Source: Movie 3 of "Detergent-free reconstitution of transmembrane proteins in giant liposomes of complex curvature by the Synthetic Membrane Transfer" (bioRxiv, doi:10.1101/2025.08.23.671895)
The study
The authors develop a way to place transmembrane proteins, carried in styrene-maleic acid polymer particles, into the membrane of giant unilamellar vesicles (GUVs), and combine it with a method that reshapes the vesicles. There are no living cells.

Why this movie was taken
It is an example of the combined method applied to Mic10, a hairpin membrane protein of the mitochondrial MICOS complex. Purified Drosophila Mic10b fused to split GFP was supplied inside the GUVs; hyperosmotic conditions and cholesterol-functionalized DNA nanostars in the outer buffer deform GUVs into dumbbells joined by narrow membrane necks. Here a GUV is shaped into a chain of dumbbells. Single panel, epifluorescence microscope: brightfield (grey) merged with GFP from Mic10 (green). The stated frame rate is 1/3 frame per second, i.e. one every 3 s; a title card comes first. No clock or scale bar is seen in the frames supplied.

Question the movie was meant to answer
Where is the Mic10 signal on the reshaped GUV, and how does its position behave over time?

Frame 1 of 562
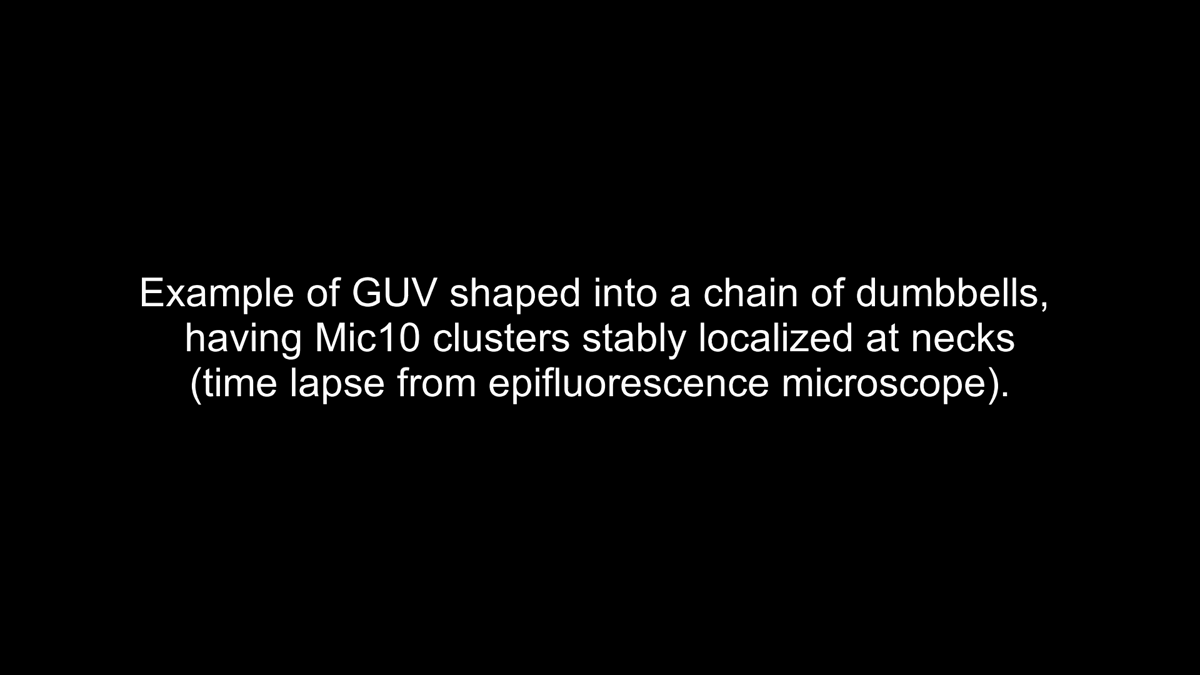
The system is a cell-free model of a mitochondrial crista junction: a giant lipid vesicle whose membrane carries Mic10 and is drawn into lobes joined by narrow necks. In mitochondria, Mic10 is a small hairpin protein of the MICOS complex, and other work shows that it oligomerizes and bends the inner membrane where cristae meet the boundary membrane. Here, polymer particles deliver Drosophila Mic10b from the vesicle lumen, so its split-GFP tag reports where the protein is. Outside, hyperosmotic buffer draws water out and leaves spare membrane area, while cholesterol-anchored DNA nanostars crowd the outer leaflet and probably favour outward curvature. Together they fold that spare area into lobes and necks without needing Mic10.

The experiment therefore asks whether Mic10 spreads over the lobes or gathers at the strongly curved, saddle-shaped necks, and whether it stays there. Retention could reflect curvature preference, oligomers too large to diffuse away, or trapping of aggregates in the constriction; position alone will not separate these.

No vesicle is visible yet. The title card states that the GUV is already a chain of dumbbells with Mic10 clusters stably at its necks, which is the authors' conclusion and which the coming frames must test.

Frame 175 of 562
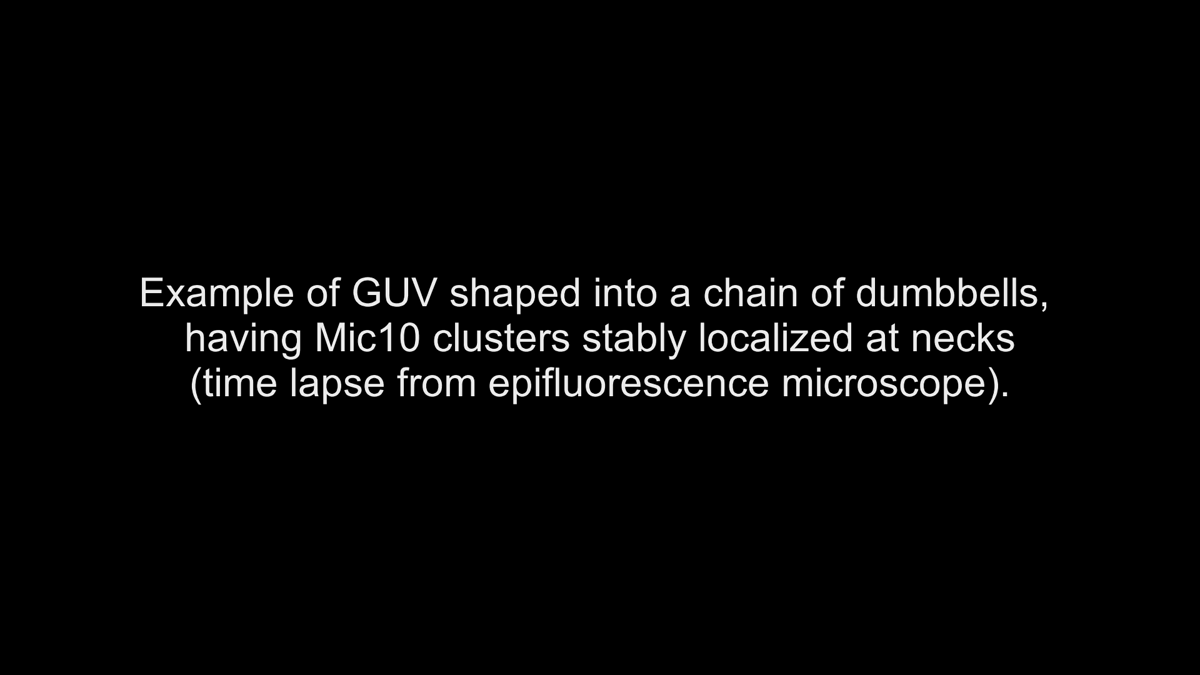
The vesicle and its Mic10 are still out of view: the title card has only begun to fade, so this interval says nothing about whether the protein sits at the necks or stays there. These opening frames carry no experimental time, so the number of frames elapsed cannot be counted as minutes of Mic10 retention; that clock starts only when the GUV appears.

When it does, the useful test will be whether each cluster moves with its own neck as the lobes jostle. A small, freely diffusing membrane protein would typically explore a micrometre-sized lobe within seconds, so a spot that remains at a neck over many 3 s intervals would imply that something holds it there.

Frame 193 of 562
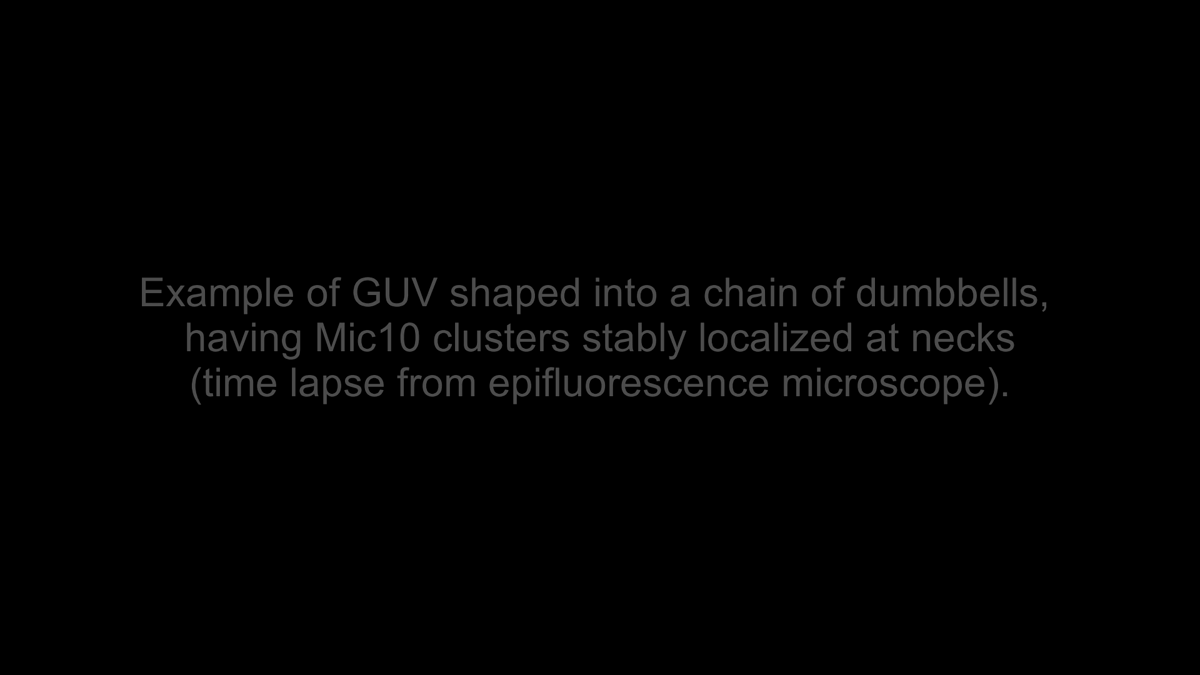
The vesicle and its Mic10 remain unseen, because the title card is still fading, so this interval adds no evidence about where the protein sits or how long it stays.

One point will matter once the GUV appears. Recording probably starts after the osmotic and nanostar treatment has already shaped the membrane, since the card describes a finished chain of dumbbells. If so, the movie can show whether Mic10 clusters persist at necks, but not how they got there: they might have assembled on curved membrane, drifted in and been caught, or been present before the neck closed around them. Seeing a neck form, or a cluster arrive at one, would be needed to tell these routes apart.

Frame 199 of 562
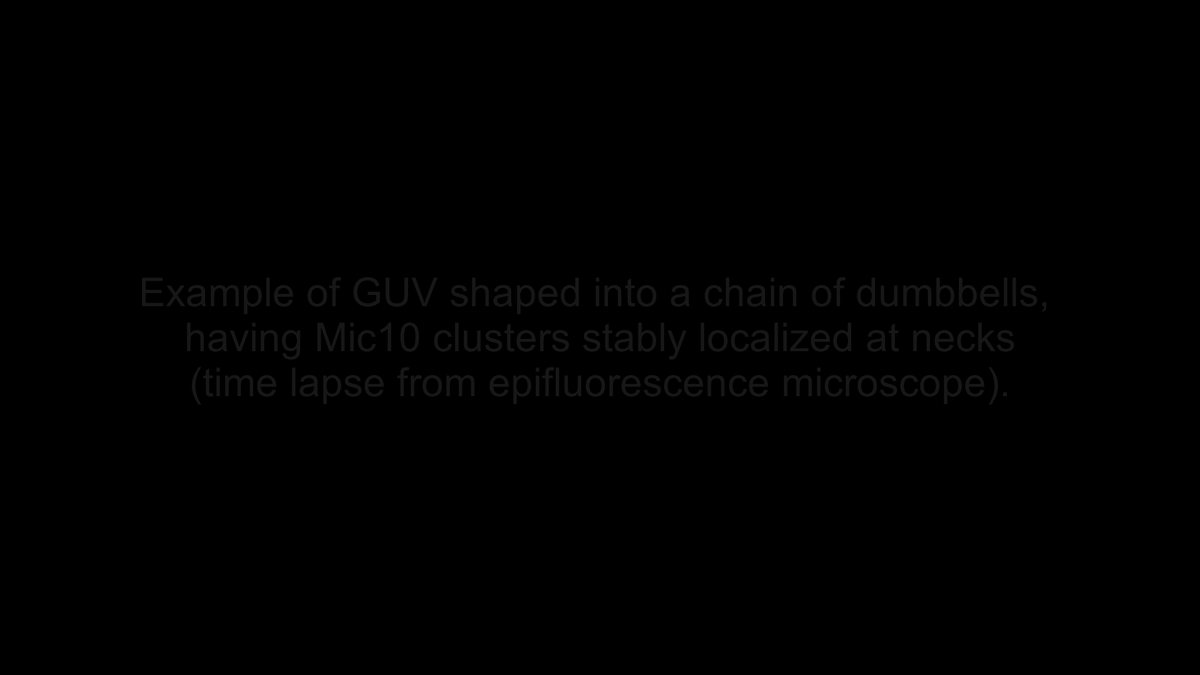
The vesicle and its Mic10 are still not in view: only the title card, now almost gone, is present, so this interval shows nothing about the membrane or the protein.

A point to settle before the GUV appears is what a bright neck would mean. In epifluorescence, light from above and below focus adds up, and two lobes meeting at a neck bring extra membrane into one small spot. Evenly spread Mic10 could therefore look somewhat brighter there without being enriched. A real cluster should be compact and far brighter than the lobe outlines, and some necks might lack one. Lobes that stay dark beside bright necks would argue that most of the detectable Mic10 is gathered into clusters rather than exchanging with a large mobile pool.

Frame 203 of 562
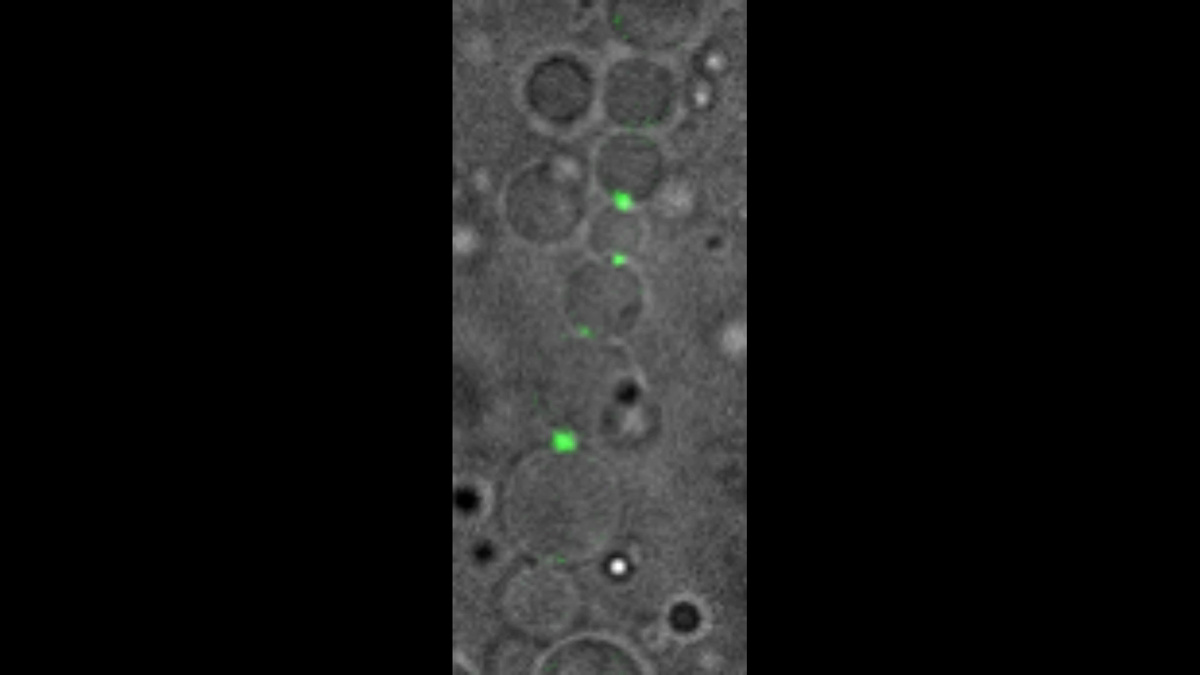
Mic10 is gathered mainly where neighbouring lobes of the now visible chain meet. Two compact clusters flank the smallest lobe, a weaker one lies beneath the next lobe, and the largest marks the junction between a faint lobe and the broad one below. The lobe outlines carry almost no GFP, which is hard to explain by two evenly labelled membranes overlapping at a neck and favours real enrichment, although the display contrast may hide a dilute Mic10 pool.

The junctions are unequal: some above and below these clusters show only a trace. If neck curvature alone recruited freely exchanging protein, similar necks should fill similarly, so the difference could reflect how many clusters reached each site or differences in neck width. It could also be focus, because the lobes are not equally sharp and so lie at different heights; one image cannot separate these. Brightfield does not resolve the necks, so it cannot show that every touching pair of lobes is connected. The membrane is already shaped, as expected; retention is still to be tested.

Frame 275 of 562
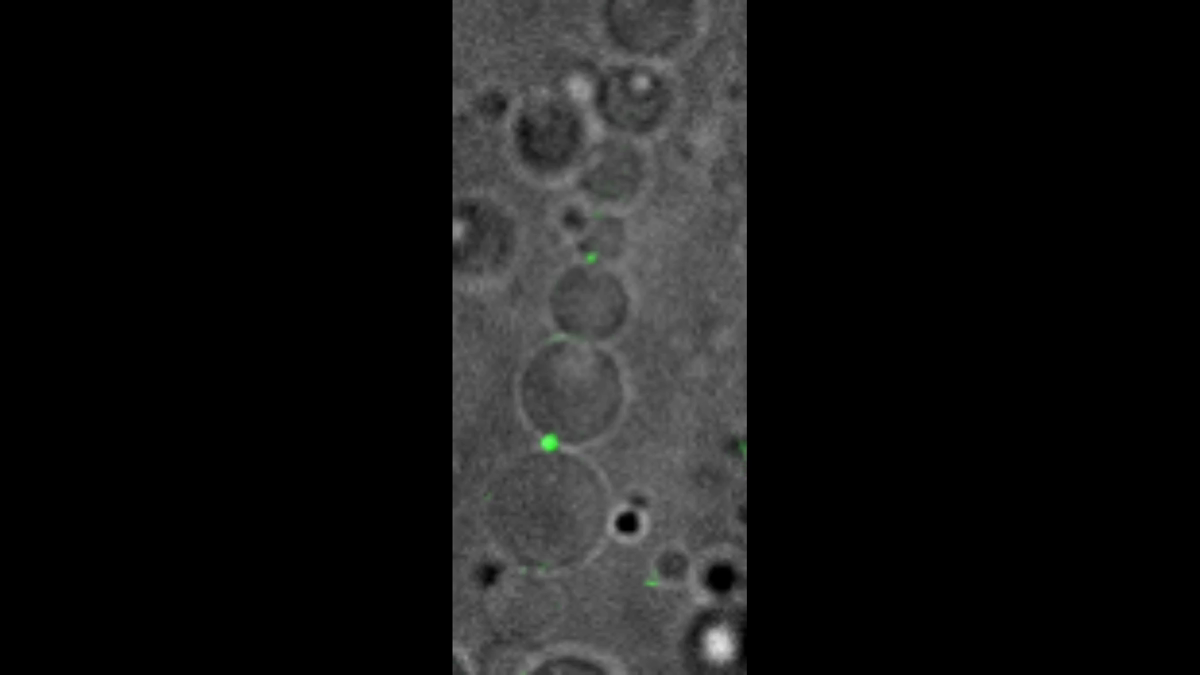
Mic10 stays at the best-tracked junction while the chain sways and tilts: the largest cluster remains between the same two lobes and shifts sideways with them. It falls to about a third of its brightness midway, in the same exposure as the cluster below the smallest lobe, while the lower lobes blur and the cluster above the smallest lobe stays bright. Both then recover in place as the lobe outlines sharpen, which fits the lower chain tilting through focus rather than protein leaving and returning.

Each 3 s exposure is held for six movie frames, so this interval is only about 36 s. Even that is long for free diffusion: on an undeformed spherical GUV in the same study, Mic10 clusters rearrange along the membrane from one 3 s exposure to the next. Clustering alone therefore does not immobilize Mic10; something about the junction, curvature preference or trapping, probably holds it.

The cluster above the smallest lobe drops to a trace in the last 20 s, but the lobes there have changed focus too, so loss is unproven. Spots also flash at the junction between two upper lobes and beneath the broad lobe, so focus does hide some labelled necks. Brief spots beside the upper lobes may be mobile clusters or free particles.

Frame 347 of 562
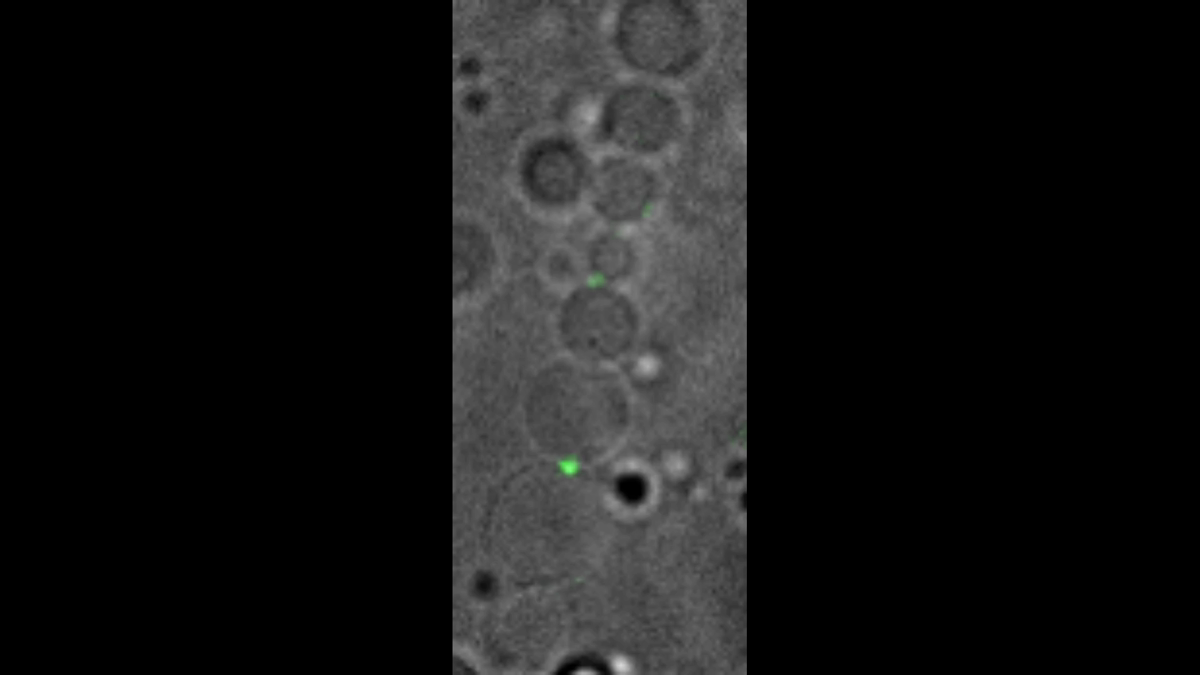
Mic10 stays clustered at the junctions for roughly another 36 s. The largest cluster keeps its place between the same two lobes, and the lobes neither merge nor separate as the chain sways. This cluster falls to about a third of its brightness once, as the lobe above it also loses its outline, then returns bright at the same site within two exposures. That recovery argues for focus, since released or bleached protein would not readily reappear there. The cluster below the smallest lobe also disappears and comes back in place.

The cluster above the smallest lobe, which I had left as possibly lost, becomes bright again in a single exposure before fading, so it was not permanently lost. Spots also come and go at or near the upper-lobe junctions, beneath the broad lobe and, faintly, below the lobe under the smallest one. Mic10 therefore probably occupies more necks than any one focal plane reveals, though small mobile clusters could explain some flashes; a few spots lie on lobe outlines away from any junction. Shared movement of the lobes fits membrane necks, but nanostar-mediated adhesion could also hold them together.

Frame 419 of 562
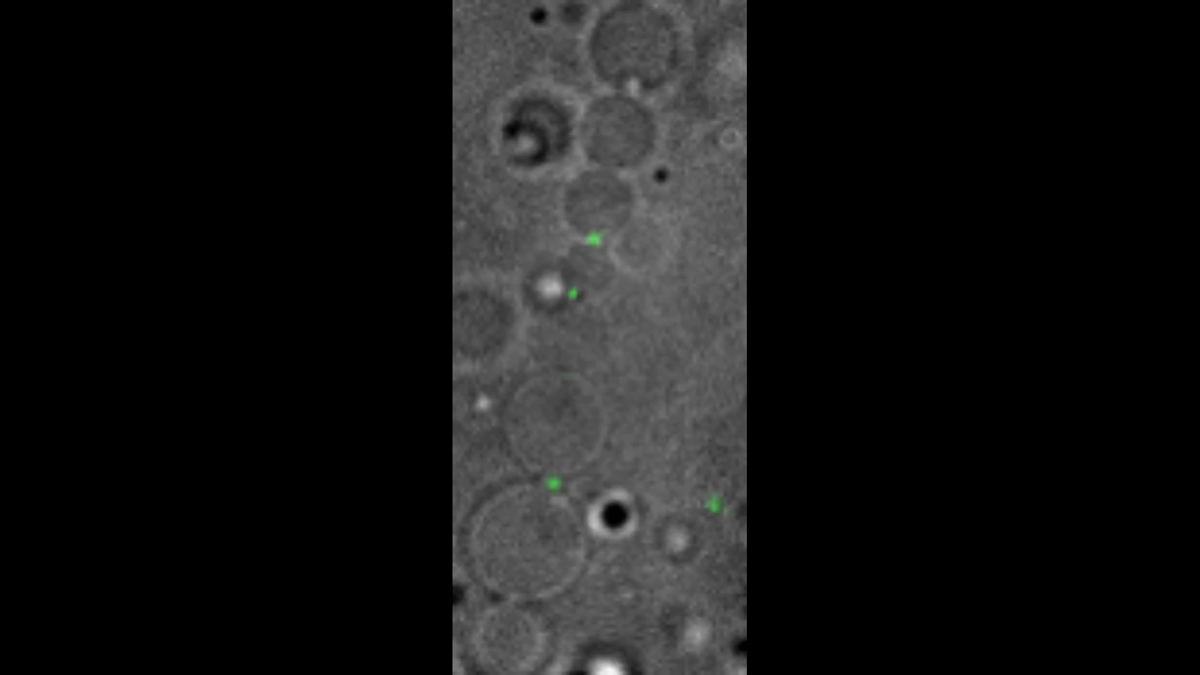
Mic10 persists at the same three junctions through another 36 s, about 1.8 minutes since the chain appeared. The clusters flanking the smallest lobe start faint and nearly vanish. The upper one then flickers back, and in the last third of the interval both brighten while staying at the lobe's two ends. The lowest cluster keeps its place above the broad lobe but ends dimmer. Protein moving from the lowest site to the upper pair is an unlikely explanation, as these sites are two lobes apart and no spot is seen between them, although a fast crossing within a 3 s gap could be missed. Tilting of the chain through focus explains the changes better, and bleaching alone could not brighten the upper pair.

The lowest cluster stays bright for a time after the lobe above it fades, and dims as the broad lobe sharpens, so a lobe's midplane and its neck need not come into focus together. The lobe returns with the cluster still between the pair, which fits a lasting attachment.

A bright spot also rides on a dark particle away from the chain, so some GFP signal exists outside necks, probably as aggregates or on other vesicles.

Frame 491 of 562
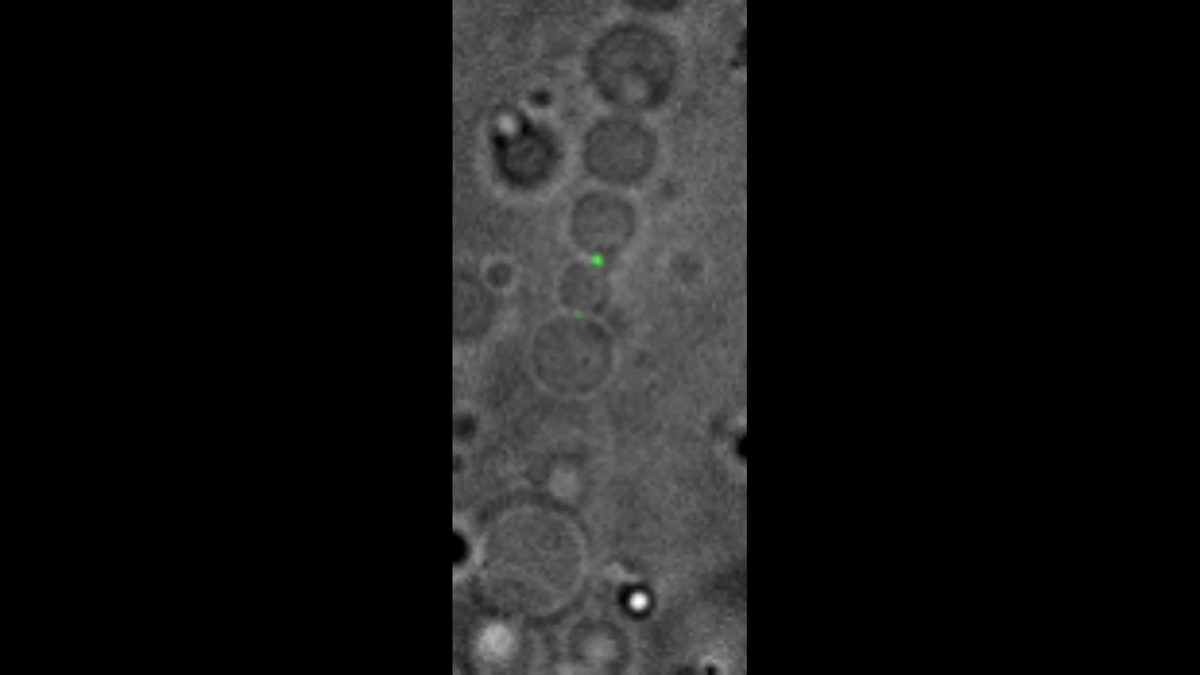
Mic10 remains at the two ends of the smallest lobe for about another 36 s, but its fate at the largest junction becomes uncertain. The cluster there flickers between bright and less than half that level, is still bright at the top of the broad lobe when the lobe above has faded from view, then dims over the last three exposures and is undetectable at the end. The broad lobe still has a clear outline, but its neck may lie at another height; loss or bleaching is possible, though earlier fades reversed. The broad lobe and upper chain have shifted by similar amounts, so the intervening lobe probably still links them out of focus.

The two upper clusters now often brighten at different times, unlike their earlier joint recovery. Their repeated return to the same two ends fits rocking of the small lobe through focus better than exchange, although a crossing within one 3 s gap would go unseen.

A spot appears over the broad lobe near its edge, away from the tracked neck, in one exposure only. It could be mobile membrane-bound Mic10 or an overlying aggregate, so strict confinement to necks is not proven.

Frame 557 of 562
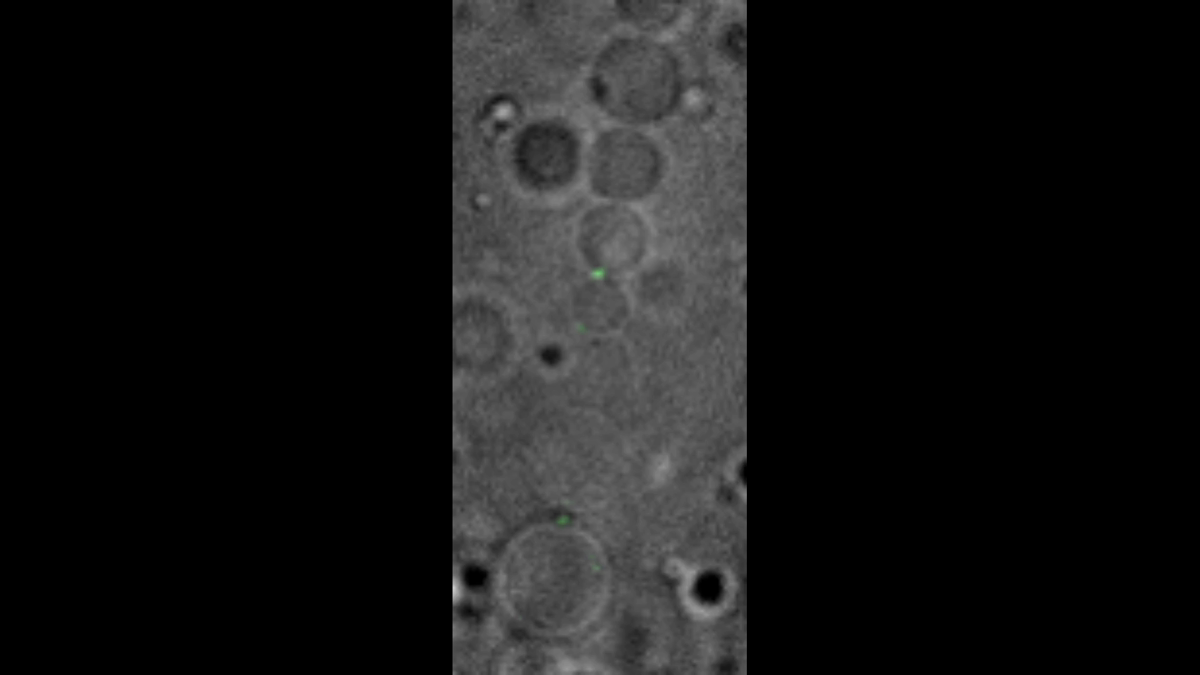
Mic10 is still at the largest junction, so the disappearance that ended the last interval was not loss. The cluster returns at the top of the broad lobe, is very bright for two exposures, dims to undetectable and then reappears faintly at the same site. Bleaching cannot produce such rebounds, and movement through focus explains them best, although bleaching may contribute to the weaker signal now seen. The lobe above reappears as a faint outline, and the broad and small lobes keep their spacing, which supports my guess that the intervening lobe still links them.

The cluster above the smallest lobe vanishes and returns, and the one below tends to be bright when its partner is dim, again at fixed ends of that lobe, as expected if the lobe rocks through focus.

Over about 3 minutes (60 exposures, 3 s apart), the three junctions keep their Mic10, supporting the authors' claim of stable neck localization on that time scale. Faint spots elsewhere, including near the broad lobe's edge, where one coincides with a dark particle, leave a minor off-neck population possible. Whether curvature preference or trapping of clusters too large for the neck holds the protein remains open; photobleaching single clusters would help separate them.

